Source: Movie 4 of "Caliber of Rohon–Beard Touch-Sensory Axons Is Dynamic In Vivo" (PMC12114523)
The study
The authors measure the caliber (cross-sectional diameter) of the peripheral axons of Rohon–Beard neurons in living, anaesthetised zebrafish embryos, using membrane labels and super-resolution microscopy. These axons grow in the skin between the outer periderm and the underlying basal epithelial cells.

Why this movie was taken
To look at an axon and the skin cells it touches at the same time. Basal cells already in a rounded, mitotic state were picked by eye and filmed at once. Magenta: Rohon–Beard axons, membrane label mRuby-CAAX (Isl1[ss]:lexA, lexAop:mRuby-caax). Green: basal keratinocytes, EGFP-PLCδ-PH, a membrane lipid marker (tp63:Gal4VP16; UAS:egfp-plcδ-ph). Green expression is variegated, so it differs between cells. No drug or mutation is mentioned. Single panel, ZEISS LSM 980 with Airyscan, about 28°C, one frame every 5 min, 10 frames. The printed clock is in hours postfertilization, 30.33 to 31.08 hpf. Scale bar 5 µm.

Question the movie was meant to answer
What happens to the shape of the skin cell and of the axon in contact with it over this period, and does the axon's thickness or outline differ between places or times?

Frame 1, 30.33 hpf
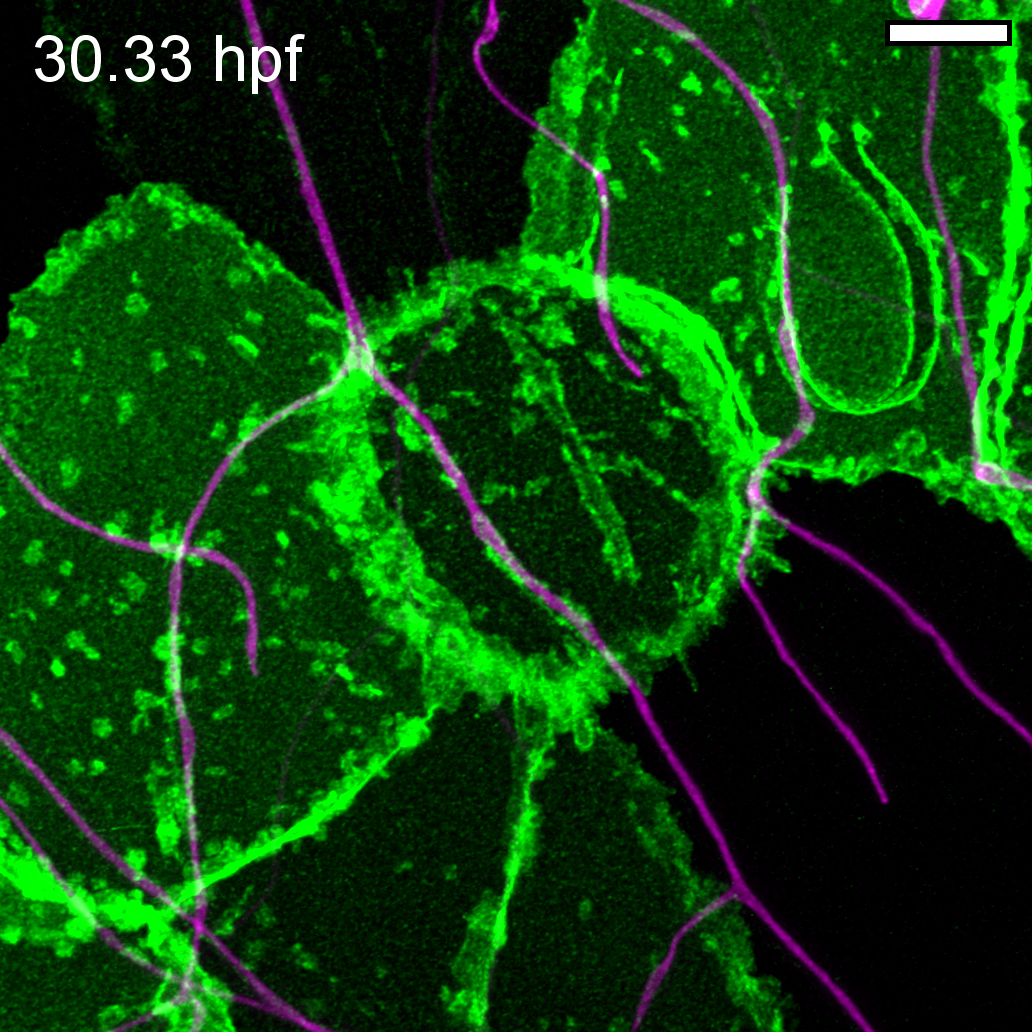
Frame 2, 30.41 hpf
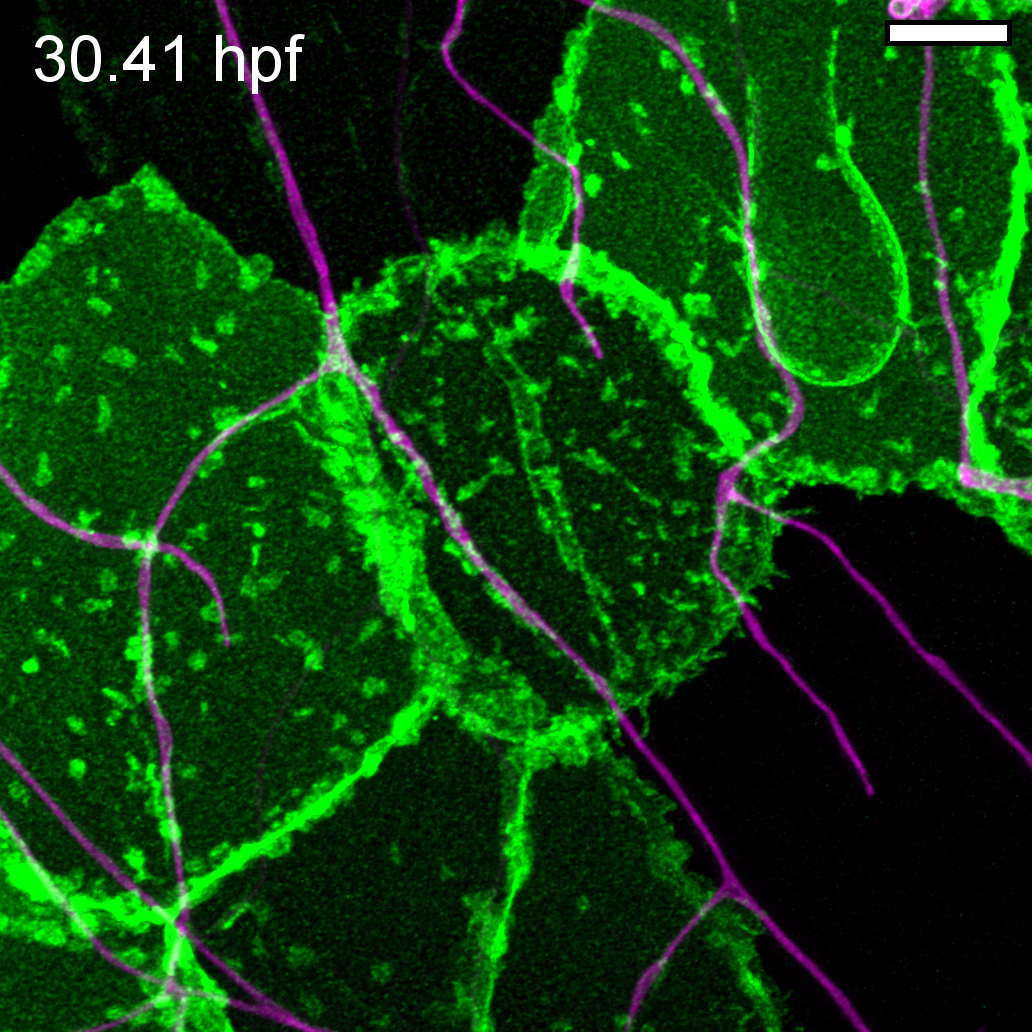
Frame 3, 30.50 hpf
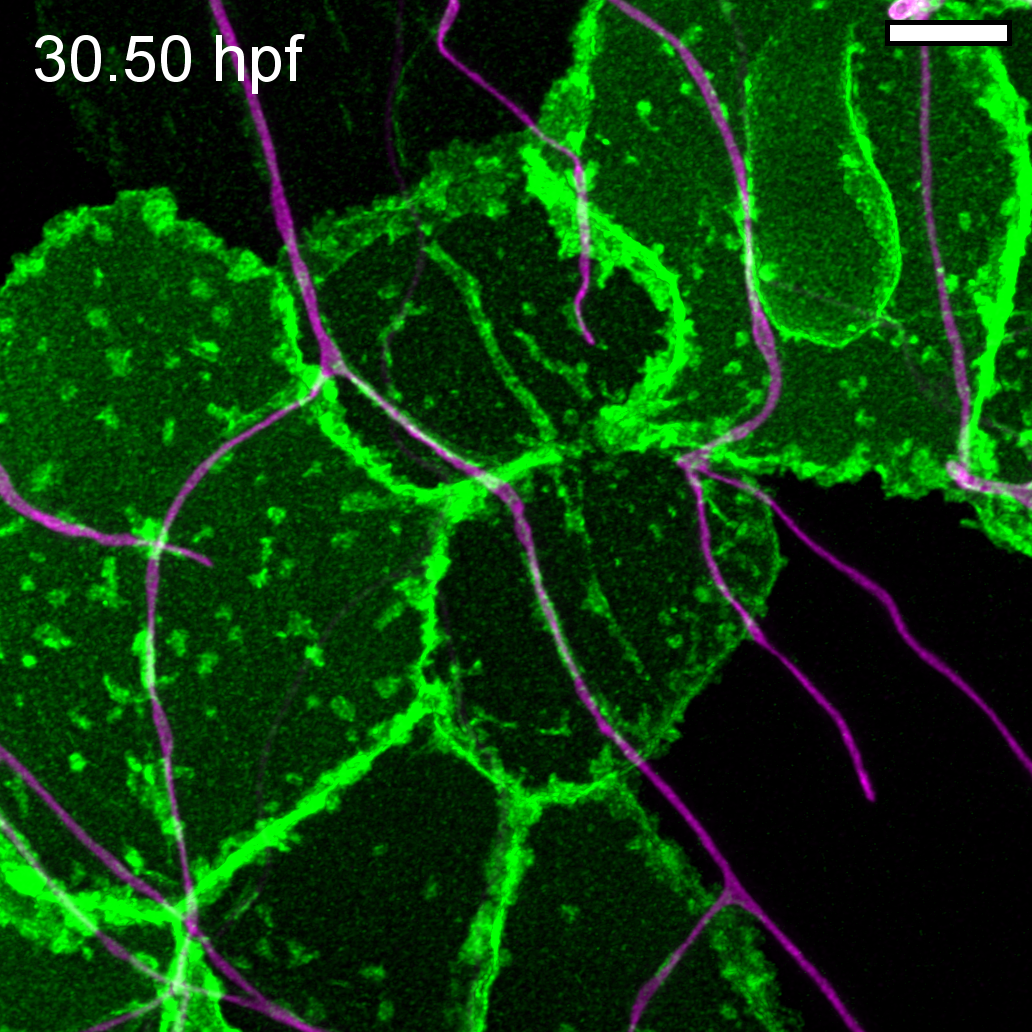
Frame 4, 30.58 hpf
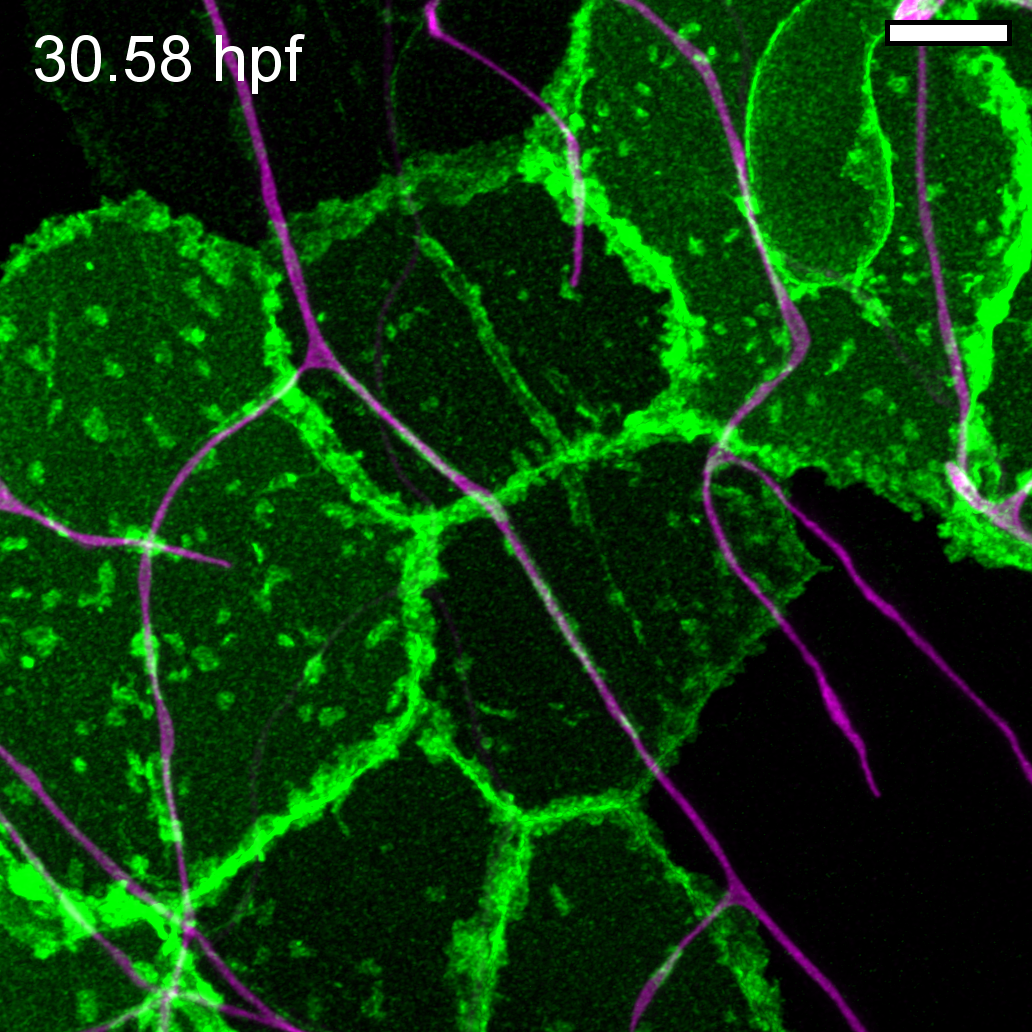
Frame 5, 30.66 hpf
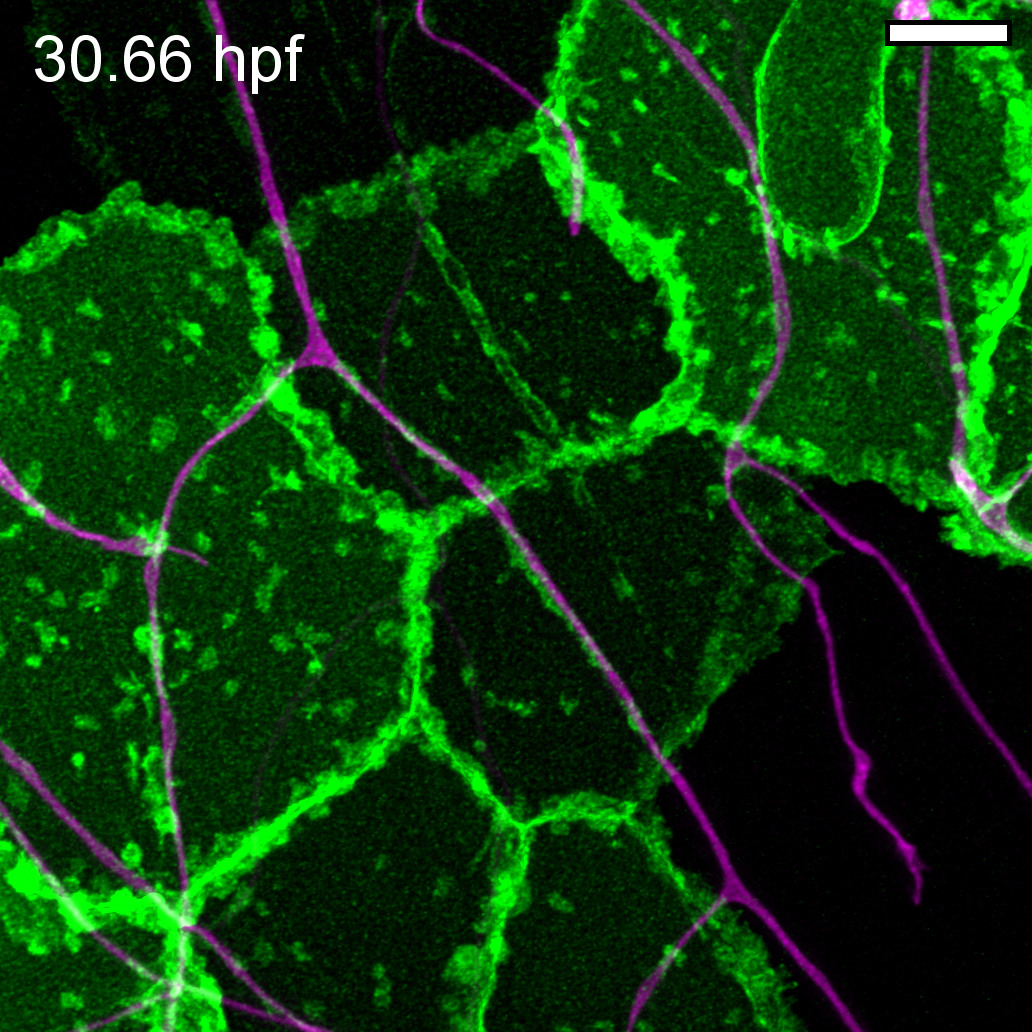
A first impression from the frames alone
The crossing axon slims and loses its beads as the cell beneath it cleaves, then only partly recovers. Seen: the axon over the rounded cell is uneven and beaded (notes: about 0.4-0.5 µm). It becomes smooth and about 0.35 µm when the furrow forms, and stays near 0.4 µm afterwards, while axon off the cell hardly changes. Inference: the shape or tension of a mitotic skin cell may set local axon caliber within minutes, by stretch, by altered compression between periderm and basal cell, or by membrane being drawn along the axon. The baseline before rounding was not filmed, and the widths are near the resolution limit.

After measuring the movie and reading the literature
Axon slims as skin cell beneath it divides
In one filmed case, a touch-sensing nerve fibre lying over a dividing skin cell became about a fifth thinner within 15 minutes as the cell split and flattened, but the paper already shows this same fibre, finds no significant average thinning across seven fibres, and shows that such fibres change thickness anyway.

This rests on one brightly labelled axon and one division. The tests that would show a cause (z-stacks, the state before rounding, faster sampling, blocked division) cannot be run on this movie, and the paper's own seven-axon test came out not significant.

What is seen: over the rounded cell the axon is thick and lumpy; once the cell furrows and flattens, it is thinner and straighter. Its mean width over the cell fell from 0.474 to 0.370 µm between frames 1 and 4, mostly between frames 2 and 3, and then stayed at 0.37-0.40 µm. Three width thresholds agree. The late 'recovery' is within scatter.

Several measurements go against a neat local effect. A second, dim axon crossing the same cell in projection did not thin, and an axon on a neighbouring cell did, though both are poorly measured. A segment further along the same arbor widened 18%. In Movie 2, with no skin label, a segment lost 16% in 15 minutes. Other controls, the parent, left sister and lower-left axons, changed little.

'Loses its beads' is only partly right. Small beads go, but a large swelling is there in all ten frames and overall unevenness does not fall when the furrow forms. In the eight frames after furrowing that swelling lies within about 1 µm of where the new daughter border crosses the axon. That is one event; the swelling was there beforehand, and the cell's outer border has none, so chance is a good explanation.

Release of slack as the daughters spread is the leading idea, but stretching alone does not fit. Between fixed branch points the axon lengthened only 7%, while its contact with the cell, measured from the upper branch point, grew by about a third. Much of that growth is the border moving along the axon. A 7% stretch should thin an axon about 3% (inference). Material must leave, or a flattened axon must become rounder; this flat projection cannot say which. Spontaneous fluctuation remains nearly as likely.

The paper already contains the finding. Figures 7A and 8B,C use this axon, 8C at exactly frames 2 and 3. The authors predicted thinning from tension, found 0.28 to 0.25 µm with p = 0.17 across seven axons, called it small and likely not meaningful, and saw beading rise in some axons and fall in others. Their significant result is that axons are thicker on rounded cells (four axons). Figure 5 shows how much calibers fluctuate anyway. The nearest papers I opened are this one and its preprint. New here are only two single-case measurements: the swelling at the new border and the mismatch between border spread and axon lengthening.

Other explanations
1. Spontaneous caliber fluctuation coinciding with division, about 35%. For: in Movie 2 a 16 µm segment fell 16% over three frames (0.480 to 0.401 µm), and SD changed about two-fold between frames; Fig 5C,F shows whole segments widening and narrowing; mean RSD at 1 dpf is 28%; off-cell controls here rose 18% and fell 30%. Against: the on-cell fall is larger than any three-frame fall in that Movie 2 segment and covers a long stretch at the time of furrowing.
2. Change of cross-section (flattened between periderm and bulging cell, then rounder), about 12%. For: explains apparent volume loss; compression induces varicosities within seconds in culture, with half recovery in 20 min or more (PMC8785443). Against: integrated intensity per length also falls (1674 to 1284); no z-data.
3. Imaging artefact as sole cause (tilt over the dome, focus, deconvolution, projection), about 8%. For: near resolution; axon lies on a dome (Fig 7D). Against: peak brightness along the axon is flat (148, 142, 147, 145), three thresholds agree, several neighbouring axons keep their width.
4. Cytoplasm or membrane moved along the axon: a possible route within the main explanation. Parent and lower segments widen, but from few bins and the parent widens before the main fall.

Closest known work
Nearest: PMC12114523 (opened), same movie, same axon, same comparison, same tension idea; it averages 7 axons and finds no significant fall. PMC11661087 (opened): preprint, same conclusions. PMC11706780 (opened): membrane mechanics set nanopearling in mouse CNS axons; no dividing neighbour. PMC8785443 (opened): compression rapidly induces varicosities in cultured neurons; injury setting. PMC7190353 (abstract only): actin-spectrin lattice buffers axon tension. Searches for a neighbouring mitosis deforming an axon gave only the source paper and preprint as relevant. Left as new: only two single-case measurements, the swelling at the new border and the small branch-to-branch lengthening.

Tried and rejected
First Movie 2 run misread the scale bar (49 px) and lost profiles; discarded and redone with a 116 px scale (bar 117) and outlier rejection. Movie 3 is chosen clips of fluctuation types, so not a neutral control. Border position in frames 1-2 of a check is not a daughter border, so not used. Pure constant-volume stretch rejected as a full account. The dim and right-hand axons were tried as extra cases; both are too poorly measured to decide, and neither supports a change confined to the dividing cell.

